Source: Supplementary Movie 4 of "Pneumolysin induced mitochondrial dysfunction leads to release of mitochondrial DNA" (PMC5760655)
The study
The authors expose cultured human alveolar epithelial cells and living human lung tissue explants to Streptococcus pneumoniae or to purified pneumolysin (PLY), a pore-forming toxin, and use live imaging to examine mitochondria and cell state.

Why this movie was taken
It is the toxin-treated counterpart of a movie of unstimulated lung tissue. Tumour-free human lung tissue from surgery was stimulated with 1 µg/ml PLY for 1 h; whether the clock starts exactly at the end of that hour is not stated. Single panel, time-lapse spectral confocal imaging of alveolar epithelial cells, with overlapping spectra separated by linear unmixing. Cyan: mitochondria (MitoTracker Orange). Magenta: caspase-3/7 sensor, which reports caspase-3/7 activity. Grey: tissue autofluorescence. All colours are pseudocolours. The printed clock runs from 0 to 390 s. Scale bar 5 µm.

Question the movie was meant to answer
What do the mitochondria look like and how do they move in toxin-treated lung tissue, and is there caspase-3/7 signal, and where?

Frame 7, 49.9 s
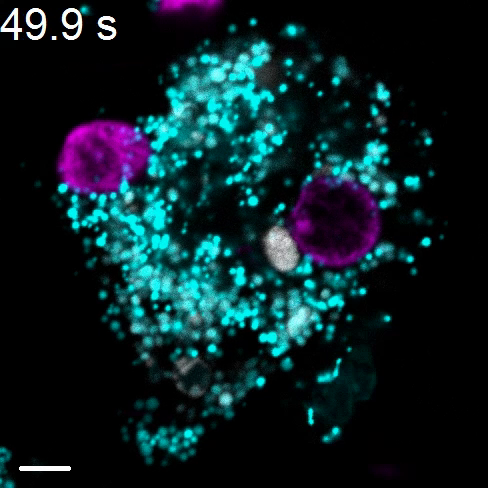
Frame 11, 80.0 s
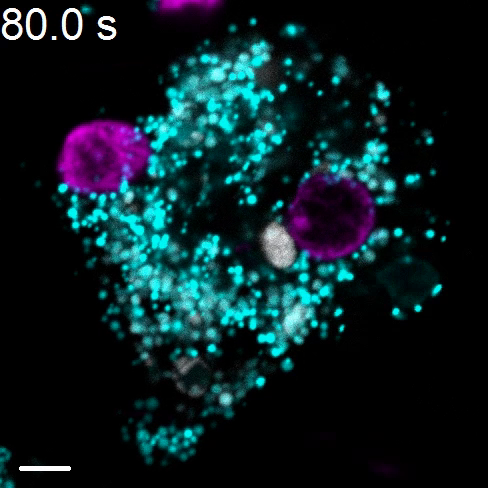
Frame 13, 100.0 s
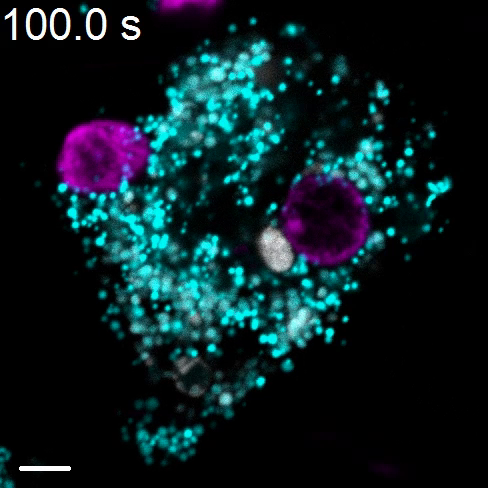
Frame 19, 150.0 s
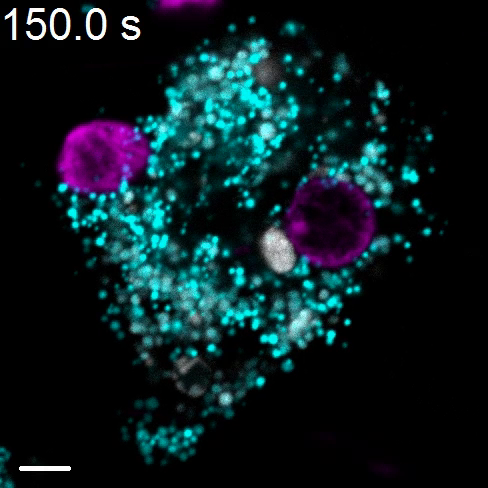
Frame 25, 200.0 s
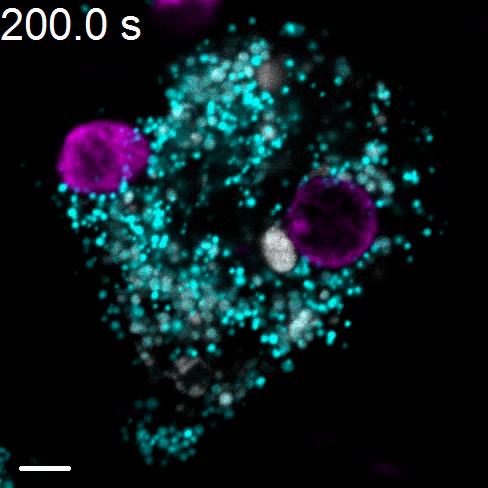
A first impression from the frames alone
One mobile cell may circle the injured epithelium in a consistent direction. Seen: bodies or elongated mitochondria appear in turn at the lower margin (about 10-50 s), beside the weaker nucleus (60-100 s), at the upper right (230-240 s), beside the third nucleus (300-330 s) and outside the brighter nucleus (350-390 s). The order is always counterclockwise in the image and close to the margin. Inference: a single leukocyte-like cell could be following the contour, with the 110-230 s gap spent out of the section. Rough distances read from the sheets give about 0.15-0.35 µm/s between stations, plausible for neutrophil crawling. The notes treat these appearances as possibly different cells and do not point out the shared order. Perimeter scanning of a toxin-damaged cell would be worth knowing about, but several cells, or crawling guided by a wall or edge, would look the same.

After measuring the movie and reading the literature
A crawling cell shoves past toxin-damaged lung cells
In one movie of toxin-treated human lung tissue, what is probably a single fast-crawling cell moves part of the way round, and partly over or under, a damaged cell mass, pushing a nucleus about one micrometre aside, but nothing shows that it is deliberately circling or inspecting the damage.

Three tests are missing and cannot be run: no marker identifies the visitor, one plane gives no depth, and there is only one toxin-treated tissue time-lapse. All that follows is one passage in one movie.

The first reader saw mobile bodies appear in counterclockwise order round a damaged mass and guessed that one cell followed its contour. The order is real: the centroid of change covers about 210 degrees in 390 s, with a long pause and one late reversal. From 10 to 100 s a compact body with short, bright mitochondria and no evident caspase signal can be seen moving at about 0.35 um/s.

It then disappears, but the gap from 110 to 230 s is not empty. A patch of disturbed epithelial mitochondria travels from the right margin through the upper-right part of the mass to where a body reappears. Across 12 intervals its path is 26.8 um; none of 20,000 shuffled orders was as short. As the body passes, the weaker nucleus moves 0.98 um and is still 0.33 um displaced at the end, while the far nucleus and three far patches stay within about 0.11 um. A crawling cell pressing from above or below is the simplest explanation; contact and depth are inferred.

Several results count against the original reading. The disturbance lies 3-7 um inside the outline at 120-170 s and later mostly 3-6 um outside it, so this is not contour-following. Two intervals, 190 and 210 s, show no qualifying disturbance. The station beside the third nucleus is at least partly that cell's own mitochondria: they remain there while a separate cluster moves away and the third nucleus drops out of section and returns. A single cell also needs about 13 um of hidden travel between 290 and 310 s. One near patch recovered almost completely, so lasting displacement is not uniform. My first, larger estimate of lasting nuclear displacement was too high.

I put one cell at 0.85 up to 240 s and 0.6 for the whole movie, and directed scanning at 0.07. In untreated tissue a faint body also passes near the imaged cell, so visitors are not shown to depend on toxin.

The source paper uses the movie for mitochondrial motility and caspase activity. Its text by keyword, Figure 1 and the supplement's legends do not mention the visitor. The nearest paper opened shows neutrophils deforming epithelial cells as they migrate in zebrafish. What remains new is one unmarked example in human lung tissue, of modest interest.

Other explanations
(a) Two or more cells in turn. For: exit at the top edge at 240-260 s, new elongated mitochondria at 270-290 s, the 13 um jump. Against: disturbance near (310,30) in every interval from 220 to 300 s, though a second cell there would give the same. About 0.35.
(b) Deliberate perimeter scanning caused by toxin damage. For: ordered path of about 210 deg with contact. Against: 3-7 um inside the outline at 120-170 s, outside it later, no full circuit, one passage, and ordinary confined crawling predicts the same. About 0.07.
(c) Floating debris, drift or focus change. Against: the body changes shape and keeps mitochondria round a dim core; far controls stay within about 0.11 um. About 0.03.
(d) The mass contracting by itself. Against: deformation starts when the body arrives and follows it. About 0.04; cause remains inferred.
(e) A motile epithelial cell or macrophage rather than a neutrophil or lymphocyte: not distinguishable; the paper itself calls cells in Movie 3 'moving alveolar epithelial cells'.

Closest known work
Nearest, PMC12889812 (opened; preprint): zebrafish neutrophils move through an epithelial 'maze', take paths of least resistance and push outward to deform epithelial cells. Same: a crawling cell deforms epithelial neighbours. Differs: identified neutrophils, actin mechanism, no toxin or human lung. Left as new here: one unmarked example in human lung tissue after toxin, with part of the displacement left at the end.
PMC8167051 (opened): neutrophils under endothelium go round focal adhesions as obstacles and deform to pass 2-6 um gaps; cultured endothelium.
PMC8100145 (opened): microvesicles from PLY-treated epithelium taken up by neutrophils; no live crawling in the passages read.
PMC9038224 (opened; review): neutrophil paths shaped largely by chemoattractants.
PMC10499897 (abstract only): immune-like cells sense curvature to circumvent obstacles.
PMC12140350 (abstract only): leukocytes push through deformable confinement.

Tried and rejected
Whole-mass brightness thresholds picked up static dots and decay residuals, so I used a static-background mask and block decorrelation. Angle alone was rejected as proof of one cell: intervals are correlated and the crop limits visible paths. The nucleus centroid residual (0.49 um) was replaced by pattern matching (0.33 um); the first attempt failed with a software error and was rerun. Cyan beside the third nucleus was rejected as purely the moving cell. The clock covers part of the late path, so that part is less certain. Faint upper-right magenta flickers are uninterpreted. Decorrelation cannot compare treated with untreated tissue, because the untreated cell itself moves throughout.

